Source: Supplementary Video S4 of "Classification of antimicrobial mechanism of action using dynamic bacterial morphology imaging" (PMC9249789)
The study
The authors stain live Bacillus subtilis (strain 168) with a membrane dye and a nucleoid dye, film single cells by time-lapse confocal microscopy while an antimicrobial is added, and test whether the changes over time can be used to sort antimicrobials by mechanism of action (cell membrane, cell wall, protein, DNA or RNA).

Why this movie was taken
It is one of a set of six, a 1% DMSO control and one antimicrobial per class. Here the drug is chloramphenicol (protein class) at 2.5 × MIC, added after 6 min, so the first frames show untreated cells. FM4-64 (red) labels the cell membrane; SYTO-9 (green) labels the nucleoid. Cells lie on an LB agarose pad containing both dyes. Single panel, spinning disk confocal, one frame every 3 min for 60 min; clock at top left in hh:mm:ss. The scale bar is unlabelled in the movie; it is probably 5 µm, as in the paper's figures.

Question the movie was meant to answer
How do the length and growth of the cells, their membrane staining, and the length, shape and brightness of their nucleoids change, if at all, after chloramphenicol is added?

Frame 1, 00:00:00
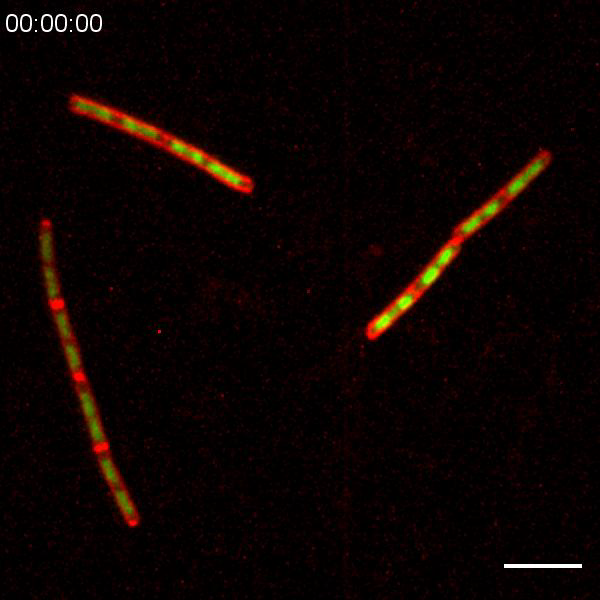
These are *Bacillus subtilis* rods, which elongate by inserting new peptidoglycan along their side walls while they copy and separate their chromosomes, then divide by building a septum between them. Sister cells often stay joined in chains until autolysins cut the shared wall. Ribosomes supply the proteins for all of this. In other bacterial work, translation also shapes the nucleoid: ribosomes on nascent mRNA, and membrane proteins inserted while their genes are still being transcribed, help keep the DNA spread out. Chloramphenicol, due after 6 min, binds the 50S subunit and blocks peptide bond formation, so the movie probes how growth, division and chromosome organisation respond when translation stops.

The cells are still untreated and look like intact, exponentially growing chains. FM4-64 outlines each rod continuously, and strong bands cross the left-hand chain where completed or nearly completed septa place two membranes side by side, dividing it into four cells. The right-hand chain is pinched and slightly bent at its central junction, so those daughters are probably beginning to separate. SYTO-9 shows elongated, lobed nucleoids, commonly two or more per cell, consistent with ongoing replication and segregation. The left-hand chain's dimmer nucleoids may reflect dye uptake or focus rather than less DNA. Growth itself cannot be judged from one frame.

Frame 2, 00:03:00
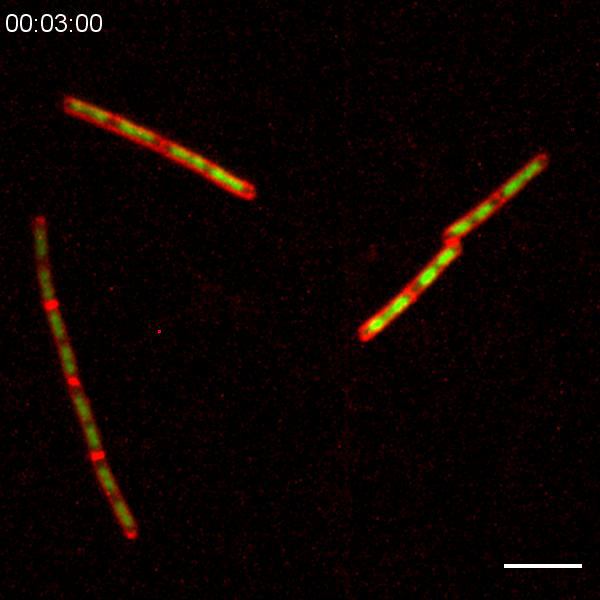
The untreated cells are actively elongating. The upper rod, the left-hand chain and both right-hand cells have each lengthened by about 5% in 3 min without obviously widening, as expected when new peptidoglycan goes into the side walls. If sustained, that rate would double their length in roughly 40 min, although one short interval gives only a rough estimate. It is the baseline against which to judge chloramphenicol.

The right-hand daughters are coming apart, which supports the earlier reading of their pinched junction. Their new poles have slipped sideways and now overlap, with strong FM4-64 signal where the two membranes touch. Autolysins have probably cut most of the shared wall, letting elongation push the poles past each other. In the left-hand chain the septa still hold, and growth carries them farther apart.

SYTO-9 still shows extended, lobed nucleoids spread along the lengthening cells, with no compaction, so chromosome organisation appears undisturbed.

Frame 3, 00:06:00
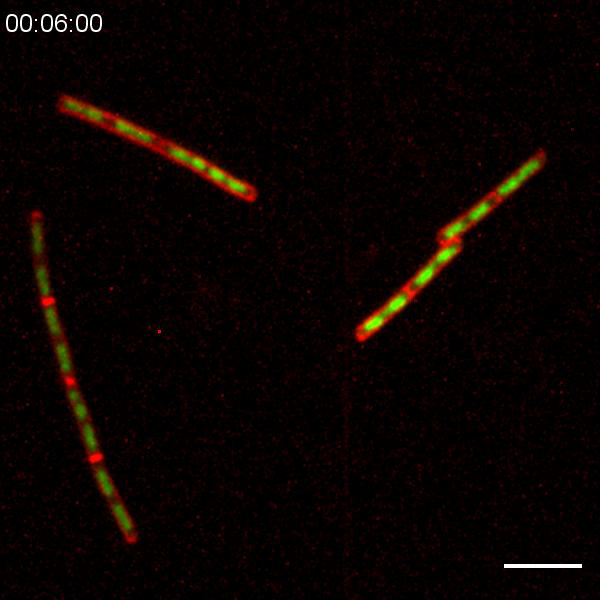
The cells are still growing and segregating their chromosomes in what is probably the last untreated frame. The upper rod, the left-hand chain and both right-hand cells each lengthened by another 3–4% or so, close to the previous interval given the measuring error. Wall synthesis has therefore stayed roughly steady, giving a usable pre-drug baseline.

In the lower right-hand cell, the SYTO-9-stained DNA in the outer half has drawn into two clearer lobes joined by a faint bridge, as expected when replicated chromosome regions move apart, although a small focus change could sharpen them. FM4-64 signal crosses midcell in both right-hand daughters, in the gap between nucleoids. This is probably early septum formation, which nucleoid occlusion would favour at a DNA-poor site, but closure cannot be judged. The daughters' new poles have slid farther past each other while staying in contact, so continued elongation is probably still pushing them apart.

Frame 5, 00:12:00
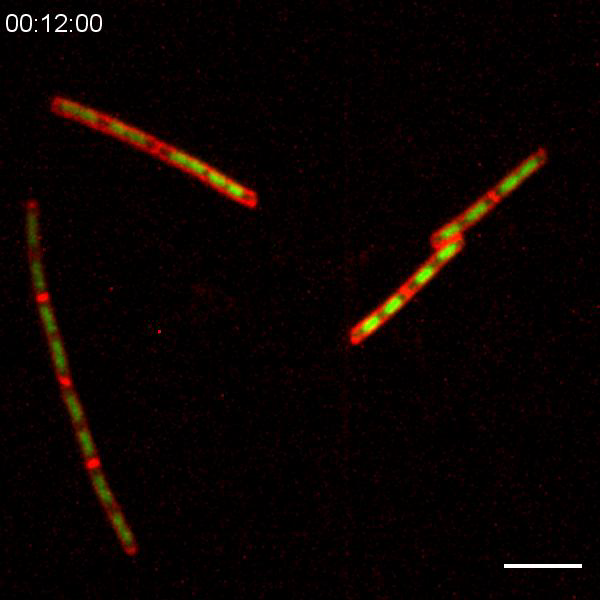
The cells have kept growing in the first 6 min after the scheduled chloramphenicol addition, so blocked translation has not yet stopped surface expansion. The left-hand chain and the right-hand cells lengthened by roughly 6–7%, somewhat less than the 8% or more of the first 6 min. The upper rod gained only about 4%, nearly all of it before 9 min, so it is probably slowing already. The drug must first diffuse through the pad, and enzymes and precursors made beforehand can probably sustain wall and membrane synthesis for a while.

Septation may also be running on existing proteins: FM4-64 now crosses midcell more distinctly in the upper right-hand cell and the upper rod, between nucleoids. Outlines remain continuous, and membrane staining has strengthened somewhat in the upper rod and lower right-hand cell, perhaps from further dye uptake.

The nucleoids remain elongated and segregated, without clear compaction. SYTO-9 has dimmed in the upper rod, mostly in one half; bleaching, focus or dye exchange could explain that without DNA loss.

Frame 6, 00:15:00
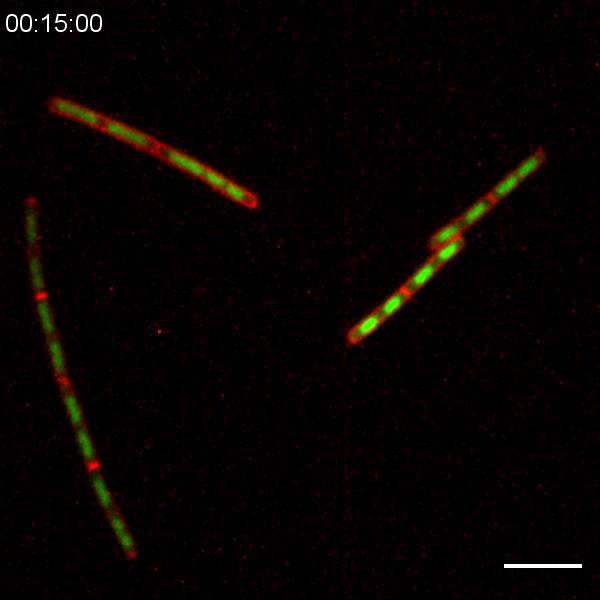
Chloramphenicol is probably beginning to limit growth. The chain and rods lengthened by only about 1–2% in this interval, against 3–5% per 3 min before the drug. All of them slowed, which fits a supply of enzymes and other proteins that is no longer replenished, though differences this small are close to the measuring error. What elongation remains probably draws on existing wall-synthesis machinery.

Division has not visibly reversed: FM4-64 forms a narrower, clearer band at midcell in the lower right-hand cell, so a septum already begun may still be closing. Membrane staining has weakened broadly, including at the left-hand chain's middle septum, but outlines stay continuous. Focus or bleaching is more likely than membrane damage.

The outer half of the upper right-hand cell now shows two clearer SYTO-9 lobes, suggesting chromosome segregation continues. The upper rod's dimmer half shows its nucleoids more clearly again, arguing against DNA loss. Nucleoids look slightly smoother, but definite compaction is not yet visible.

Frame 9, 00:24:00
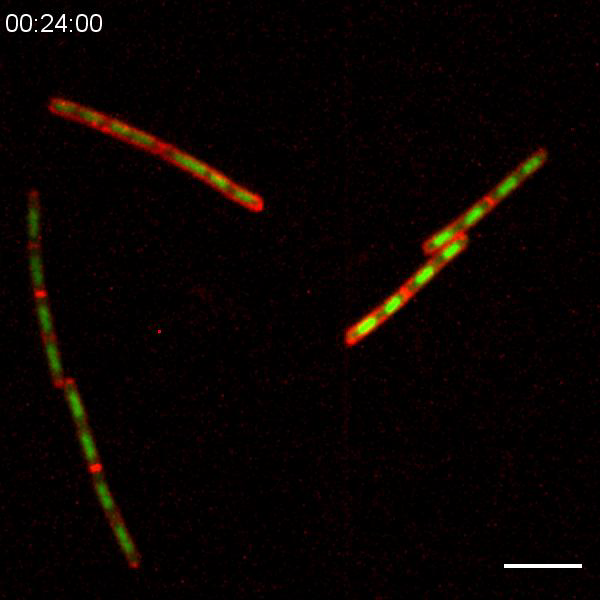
Chloramphenicol-treated cells are still growing, but slowly, while divisions already prepared run on to completion. The rods and the halves of the left-hand chain lengthened by about 3–6% over 9 min, half the untreated rate or less. That supports the earlier reading of slowing growth, with wall synthesis probably living on proteins made before the block.

The left-hand chain has come apart at its middle junction: two new poles now lie side by side, while the brighter septa on either side still hold. Autolysins already in the wall could have cut it, with residual elongation pushing the poles past each other. The weaker FM4-64 signal there at 15 min, which I put down to focus or bleaching, may instead have been the start of this separation. A faint FM4-64 band now also crosses the end cell of this chain between its nucleoids, probably a forming septum.

Chromosome segregation runs on too: a two-lobed nucleoid in the upper rod and another in the outer half of the upper right-hand cell have each parted into two bodies. The nucleoids are smooth rods and ovals, and those of the left-hand chain are as long as before, so there is no clear compaction. Membrane brightness fluctuates rather than trending, and outlines stay intact.

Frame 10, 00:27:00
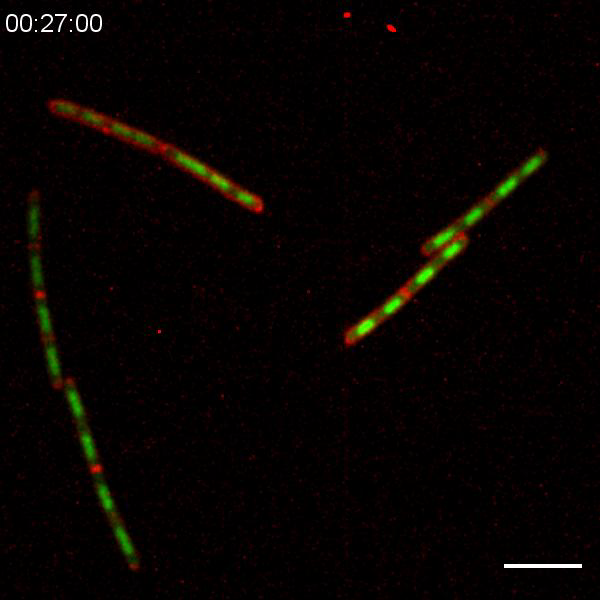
Surface growth has nearly stalled about 20 min after chloramphenicol was due. The upper rod is essentially unchanged, while the left-hand chain and both right-hand cells gained at most 1–2%, close to measuring error. The existing wall-synthesis machinery has probably become limiting, or the cells have throttled it now that protein production is blocked, although one short interval cannot show a complete stop.

The septa in the left-hand chain persist, and the poles freed at its middle junction still lie side by side, with no clear further separation. Midcell FM4-64 bands remain in the right-hand cells without visibly advancing.

FM4-64 has dimmed in every cell, but the outlines remain continuous and SYTO-9 is retained, so this is more likely a fluctuation in focus or staining than membrane damage. The nucleoids keep their positions as smooth, separate ovals and short rods, most distinctly in the lower right-hand cell. They look slightly crisper there, but the weaker membrane signal may contribute, so further compaction is not established.

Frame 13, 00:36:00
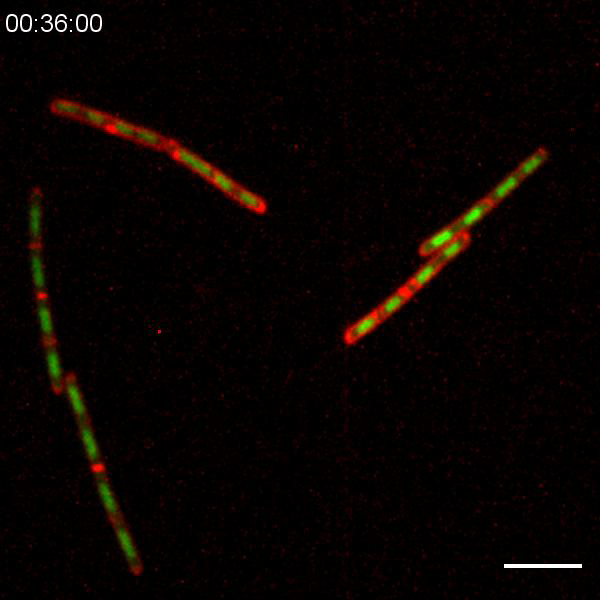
Slow surface growth persists about 30 min after chloramphenicol was due, so the near-stall I read at 27 min was a slowdown rather than a stop. Over 9 min the left-hand chain's two halves lengthened by roughly 3–5% and the right-hand cells by about 1–4%, probably on pre-existing wall-synthesis machinery. Their freed poles have slid farther past each other as a result.

The upper rod's end-to-end length has hardly changed, but its central junction is now coming apart: by 36 min the two new poles are offset and slightly overlapping, which may hide a little elongation. Autolysins already in the wall could have cut this septum. FM4-64 bands between nucleoids are clearer in the left-hand chain, fitting continued septation, although staining is also stronger in several cells.

The nucleoids remain smooth and separate. In the upper rod another two-lobed nucleoid has parted into two, so shorter bodies there reflect segregation at least partly. SYTO-9 dimmed in the upper rod and lower right-hand cell as FM4-64 brightened, so focus or dye exchange is likelier than DNA loss. Their smaller appearance in the latter does not establish compaction.

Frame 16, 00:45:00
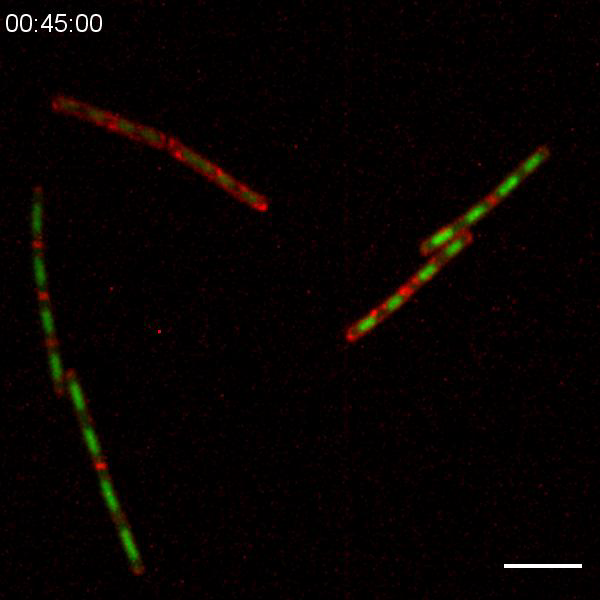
Growth has slowed again, about 40 min after chloramphenicol was due. Both halves of the left-hand chain and the upper right-hand cell lengthened by only about 1–1.5% over 9 min, and the other rods not measurably. That fits a wall-synthesis machinery no longer replenished, though reduced metabolic demand could contribute; in other work chloramphenicol makes B. subtilis produce the alarmone (p)ppGpp (PMC10989873).

The upper rod's two new poles remain offset, and a narrow dark gap shows between them, which would fit complete cutting of the wall but rests on one frame. The bright septa in the left-hand chain still hold, and the bands between nucleoids in its upper half stand out more from the side walls, so septation may be outlasting elongation.

The nucleoids remain smooth ovals and rods with wide DNA-poor gaps. In the left-hand chain each is still about 1.7 µm long, as before the drug, so these gaps widened because the cells grew around nucleoids that did not. That lowers the DNA-filled share of the cell without active contraction of the chromosome.

SYTO-9 has halved in the upper rod but changed little in its neighbours, so uniform bleaching is unlikely. Local focus or altered dye retention is possible; the nucleoids are still present, and the membrane outline, though patchier, shows no clear break.

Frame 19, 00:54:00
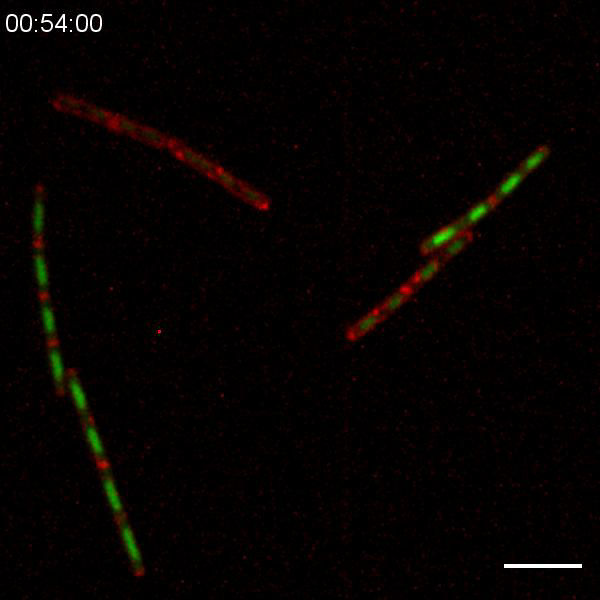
Chloramphenicol-treated cells have now essentially stopped elongating: over 9 min every rod and both halves of the left-hand chain stayed within about 1% of their length. The nucleoids keep the same number and positions, with little change in length.

Cross-bands keep developing after growth has ended. In the left-hand chain, FM4-64 between the nucleoids of the upper half has strengthened further against the side walls, and faint bands now also appear at midcell in both cells of the lower half. Septa that began earlier are probably still closing on existing division proteins, although slow dye accumulation at these sites could look similar.

Dye retention also changes, cell by cell. The lower right-hand cell's nucleoids dimmed by 48 min and stayed dim, even after its FM4-64 signal rose and fell back, while its touching neighbour ended bright. In that neighbour, the outer half alone lost most of its SYTO-9 signal at 48 min and had regained it by 51 min. Such reversibility argues against DNA loss. Because the loss stopped at the midcell band, the two halves may already be separate compartments, but a single-frame dip that coincided with an FM4-64 rise in all cells is weak evidence. Changing dye efflux or membrane potential is a possible cause; local focus is not excluded.

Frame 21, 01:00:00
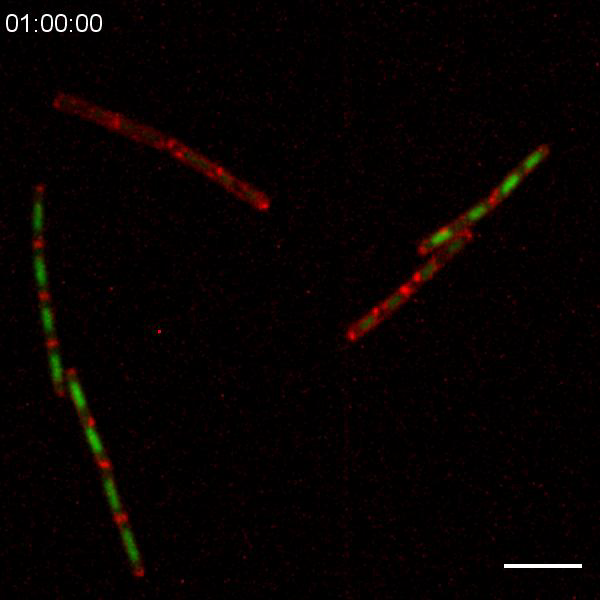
Chloramphenicol has left the cells arrested but structurally intact: about 54 min after its scheduled addition, no rod changed length by more than about 1%, within measuring error. None bulges or lyses, and FM4-64 still outlines each cell, which fits a drug that stops protein supply without breaking wall or membrane.

Membrane now crosses between neighbouring nucleoids at all three junctions in the left-hand chain's lower half, as it already did in the upper half. FM4-64 rose only modestly in the cells as a whole, whereas the band in the end cell about doubled relative to its side walls within 6 min. A general change in focus or staining therefore does not explain it; a septum closing on existing division proteins probably does, though local dye or lipid accumulation remains possible and closure cannot be judged. Each compartment would then hold one nucleoid.

The nucleoids stay smooth and in place, and there are no more of them than when the last two-lobed ones parted. SYTO-9 is now barely detectable in the upper rod, and fades further in the lower right-hand cell, especially beside its brighter neighbour. Differing dye retention, perhaps reflecting differences in physiology, remains likelier than DNA loss, but SYTO-9 brightness alone is a poor measure of the drug's action here.

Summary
*Bacillus subtilis* elongates by adding wall along its sides, moves replicated chromosomes apart, builds septa in the DNA-poor gaps, then cuts the shared wall to release daughters. Before chloramphenicol (0–6 min), the rods lengthened about 3–5% per 3 min, with extended, lobed nucleoids. Growth was slightly below that pace to 12 min, slowed clearly from 15 min, ended in the upper rod by about 24 min, and continued weakly in the others until it had almost stopped by 45 min. Existing wall-synthesis machinery probably supported this run-on while translation was blocked. Late cell-cycle steps outlasted fast growth: two-lobed nucleoids parted by 18–33 min, the left-hand chain separated at its middle junction by 24 min, the upper rod's halves shifted by 36 min, and cross-bands appeared one after another between the left-hand chain's nucleoids from 21 to 60 min. Nucleoids stayed smooth and well separated while the gaps between them widened. No cell bulged or lysed. SYTO-9 brightness diverged strongly between cells.

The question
Length is clearest: the upper rod grew about 18%, the right-hand cells about 25–30% and the left-hand chain's halves about 30–38%, mostly by 24 min, then plateaued. In the paper's DMSO control, a pair of rods lengthened about 70% by 51 min and was still growing, so the arrest can be assigned to the drug with fair confidence, though few cells are shown. FM4-64 outlines stayed continuous; overall brightness fluctuated, as it does in the control, and became patchy late. Individual nucleoids in the left-hand chain kept their length (about 1.7 µm) while their cells grew, so the DNA-filled share of the length fell from roughly two thirds to one half. Elsewhere two-lobed nucleoids resolved into shorter single ones. Clear contraction is not shown; in *E. coli*, chloramphenicol contracts nucleoids within minutes (PMC4488752). The left-hand chain held eight nucleoids throughout, whereas the control's nucleoids lengthened and divided again, so new rounds of chromosome duplication and segregation probably stopped. SYTO-9 rose somewhat in the left-hand chain, largely faded in the upper rod and lower right-hand cell, and persisted in the upper right-hand cell. The control dimmed moderately without any cell losing its nucleoids.

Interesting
1. Septation probably continues after growth slows. In the left-hand chain, midcell bands strengthened relative to the side walls at different times: in the upper half from 21–24 min, in the lower half only at 51–60 min. A common change in staining would not give that order. Division may run on preassembled machinery. Moderate confidence, because closure is not resolved. Test: film FtsZ-GFP and a fluorescent D-amino acid, with photobleaching to check closure.

2. SYTO-9 diverged between cells, even touching sisters, and for one frame at 48 min between halves of one cell. Membrane potential or dye efflux may differ between cells or sealed compartments. The lasting divergence between cells is clear, its cause uncertain; the half-cell dip is weak evidence. Test: add a potential reporter, an efflux mutant, HbsU-GFP to track DNA, and z-stacks.

3. FM4-64 became punctate along the walls by 45–60 min, most clearly in the upper rod and lower right-hand cell, the ones losing SYTO-9. Membrane reorganisation could link the two. The paper's rifampin movie shows a similar pairing of puncta with SYTO-9 loss, so it is not specific to blocked translation and may follow prolonged arrest. Low confidence; focus or dye accumulation could explain it. Test: a second membrane dye, Laurdan and electron microscopy in arrested and untreated cells.

